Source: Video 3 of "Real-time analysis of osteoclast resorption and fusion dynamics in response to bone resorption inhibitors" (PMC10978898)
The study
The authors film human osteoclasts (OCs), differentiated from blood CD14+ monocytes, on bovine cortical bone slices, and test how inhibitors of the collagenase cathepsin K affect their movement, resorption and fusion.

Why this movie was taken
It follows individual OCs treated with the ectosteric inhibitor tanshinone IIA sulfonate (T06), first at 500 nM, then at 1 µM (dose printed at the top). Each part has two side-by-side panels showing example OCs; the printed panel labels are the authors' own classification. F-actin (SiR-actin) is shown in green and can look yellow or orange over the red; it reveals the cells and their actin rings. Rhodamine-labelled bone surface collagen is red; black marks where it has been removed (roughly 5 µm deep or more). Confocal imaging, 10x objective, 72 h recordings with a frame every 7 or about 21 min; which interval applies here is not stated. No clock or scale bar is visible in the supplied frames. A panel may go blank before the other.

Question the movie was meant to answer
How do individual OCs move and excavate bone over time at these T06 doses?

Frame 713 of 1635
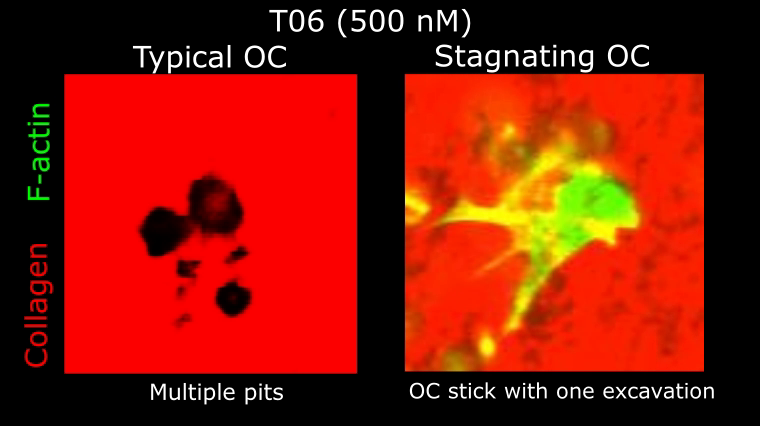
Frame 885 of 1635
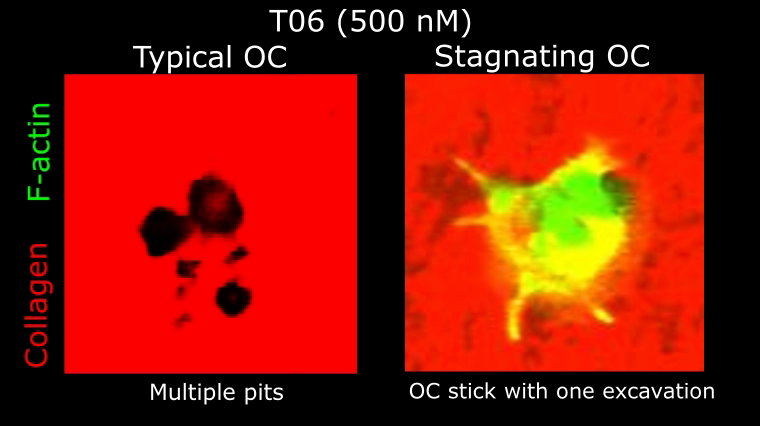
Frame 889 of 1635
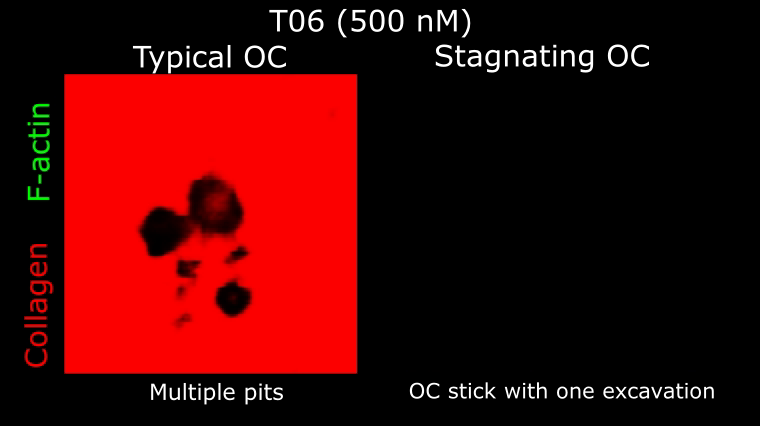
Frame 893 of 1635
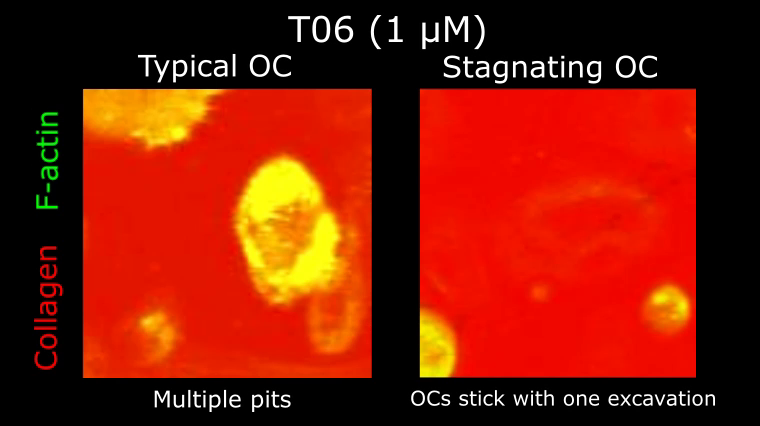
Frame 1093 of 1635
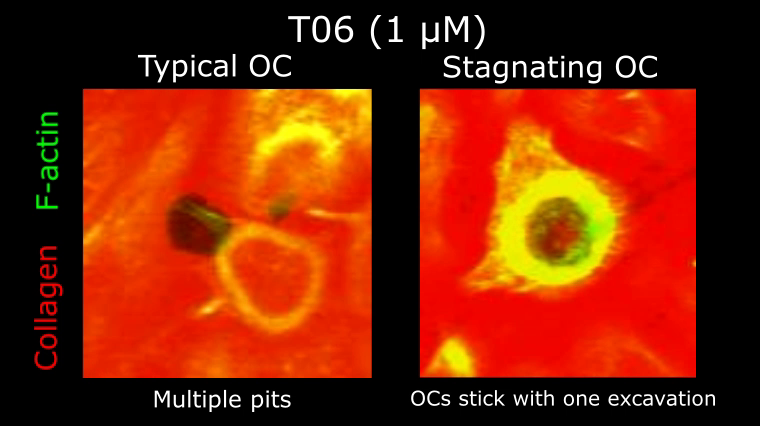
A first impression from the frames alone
Collagen persists longest in the middle of several excavations, leaving a central island. Seen: three excavations keep collagen signal in the centre while the ground nearer the actin rim is darker. The 500 nM side ring keeps a collagen core from about 634 to 770. The third 500 nM pit has a dim collagen centre and a black margin at 513. The 1 µM hollow has a reddish core inside a darker annulus at 1088-1179. The first 500 nM pit was noted as clearing from the centre, so the pattern is not universal. Inference: when collagenolysis is limiting, removal may be strongest just inside the sealing zone, leaving demineralised collagen in the middle. Alternatives are a shallower or out-of-focus centre, or labelled fragments under the cell.

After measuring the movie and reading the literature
Some inhibited bone pits keep a collagen core
In 4 of 10 pits examined under strong block of a collagen-cutting enzyme, the edge of the pit was dark while labelled collagen signal stayed in the middle; none of four untreated pits did this, too few to show that the drug causes it.

Osteoclasts dissolve bone mineral and then digest the exposed collagen, mainly with cathepsin K. The first reader saw three pits under the inhibitor T06 that seemed to keep collagen in the middle, and proposed that digestion is strongest just inside the sealing ring. The tests this needs, depth-resolved imaging of the pit floor and counts in many control pits, cannot be run on these movies. What can be measured is the red, collagen channel.

Two of the three examples are real. In the 1 µM stagnating cell, red is lowest in an annulus and higher at the centre: 142 against 168 at frame 1096, 132 against 178 at 1312, with bone at 241. The contrast nearly vanishes at 1264. In the third 500 nM pit, the collagen-only view has a centre of 101 inside a margin of 34. The 500 nM side ring is a misreading: its core is darker than the bone under the actin ring (179 against 250 at frame 679) and goes on to become the pit.

The timing differs from the claim. Both real examples began flat or darkest in the centre; the ring appeared later as the annulus deepened and the centre stalled or brightened. 'Persists longest' is too simple.

Counting pits under strong inhibition, 4 of 10 have a clear core, one has a small dot and five have none. Two of the four are at ODN 50 nM, index +0.10 to +0.20. Untreated pits: 0 of 4, index -0.04 to +0.04. That difference could be chance (p about 0.21), and the examples were picked by eye.

Other results speak against a simple reading. At T06 200 nM both pits had a brighter centre only while a cell covered them, which favours material held by the cell. A control trench also contains an unmeasured bright patch. The label reaches only 5.7 µm, so a shallow centre would look the same.

I favour incompletely removed collagen in some pits, at about 40%; fragments held by the cell are close behind. The mechanism proposed by the first reader is untested.

The source paper prints such rings (Fig. 4B, 1 µM; Fig. 1C, ODN 50 nM), and the passages I read do not comment on them, while arguing that collagen accumulates in inhibited pits. The images of Supplementary Fig. S4 were not opened. The nearest known work already reports collagen at pit bottoms and a concentric secretion-uptake layout. What is left is a modest spatial detail of a known idea.

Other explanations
(a) Labelled fragments taken up by, or held under, the cell (about 30%). For: central red rises (124 to 157 at 500 nM; 141 to 178 between 1264 and 1312 at 1 µM); both T06 200 nM pits show a brighter centre under the cell (frames 151, 431-501) and are uniform after it leaves. Against: ODN 50 nM cores remain as the cell retracts, though green there is still 69-91 at frame 2621, so absence of cell material is not proved.
(b) Shallower, still mineralised centre (about 20%). For: the label reaches only 5.7 µm, so red also reports depth. Not separable here.
(c) Focus, contrast stretch, compression or bleed-through (about 10%). For: 20.2 µm section, 10x; panels have different contrast and saturated bone, so the index is not strictly comparable between panels. Against: repeated frames agree and control pits are flat.
(d) Side ring only: colour contrast of bare bone inside a yellow actin ring; settled by the red channel.

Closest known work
Nearest: PMC4665108 (opened at passages): pits hold more demineralised collagen at the bottom than trenches, and in pit-forming cells exocytosis is peripheral and endocytosis of collagen fragments central. Same: leftover collagen and a concentric layout. Left as new: a central core seen in live recordings of some inhibited pits, developing late.
PMC8042231 (opened at passages): review; pits almost always contain plenty of collagen remnants. No radial position in the passages read.
PMC7460581 (opened at passages): central clathrin-mediated endocytosis in pits; no island.
PMC10978898 (source, opened at passages): collagen accumulation as a barrier; the rings are printed, not discussed.
PMC3827903 (search abstract only): crescent actin rings and trails; not about islands.

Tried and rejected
The first 1 µM segmentation took the panel border as the pit and was redone. Masks after about frame 1384 merge with dark streaks in the bone and were not used. The fixed-spot series for the side ring locked on to the main excavation (601,205), so core-versus-ring values and images were used. The core finder in a check also returned other holes at some frames (for example 688, 697, 706, 733, 760, 778), which were not used. The last main-movie lines of a check were cut off, so the 1 µM typical pit was judged by eye. Not measured, and could count either way: a bright patch inside a CONTROL trench (Video 1, frame 676), a large concentric figure at ODN 15 nM (Video 1, frames 2176-2226) and a mottled larger T06 1 µM pit (frames 1851-1901) (all). Small irregular dark patches near the ODN 50 nM pits gave -0.06 to +0.09.

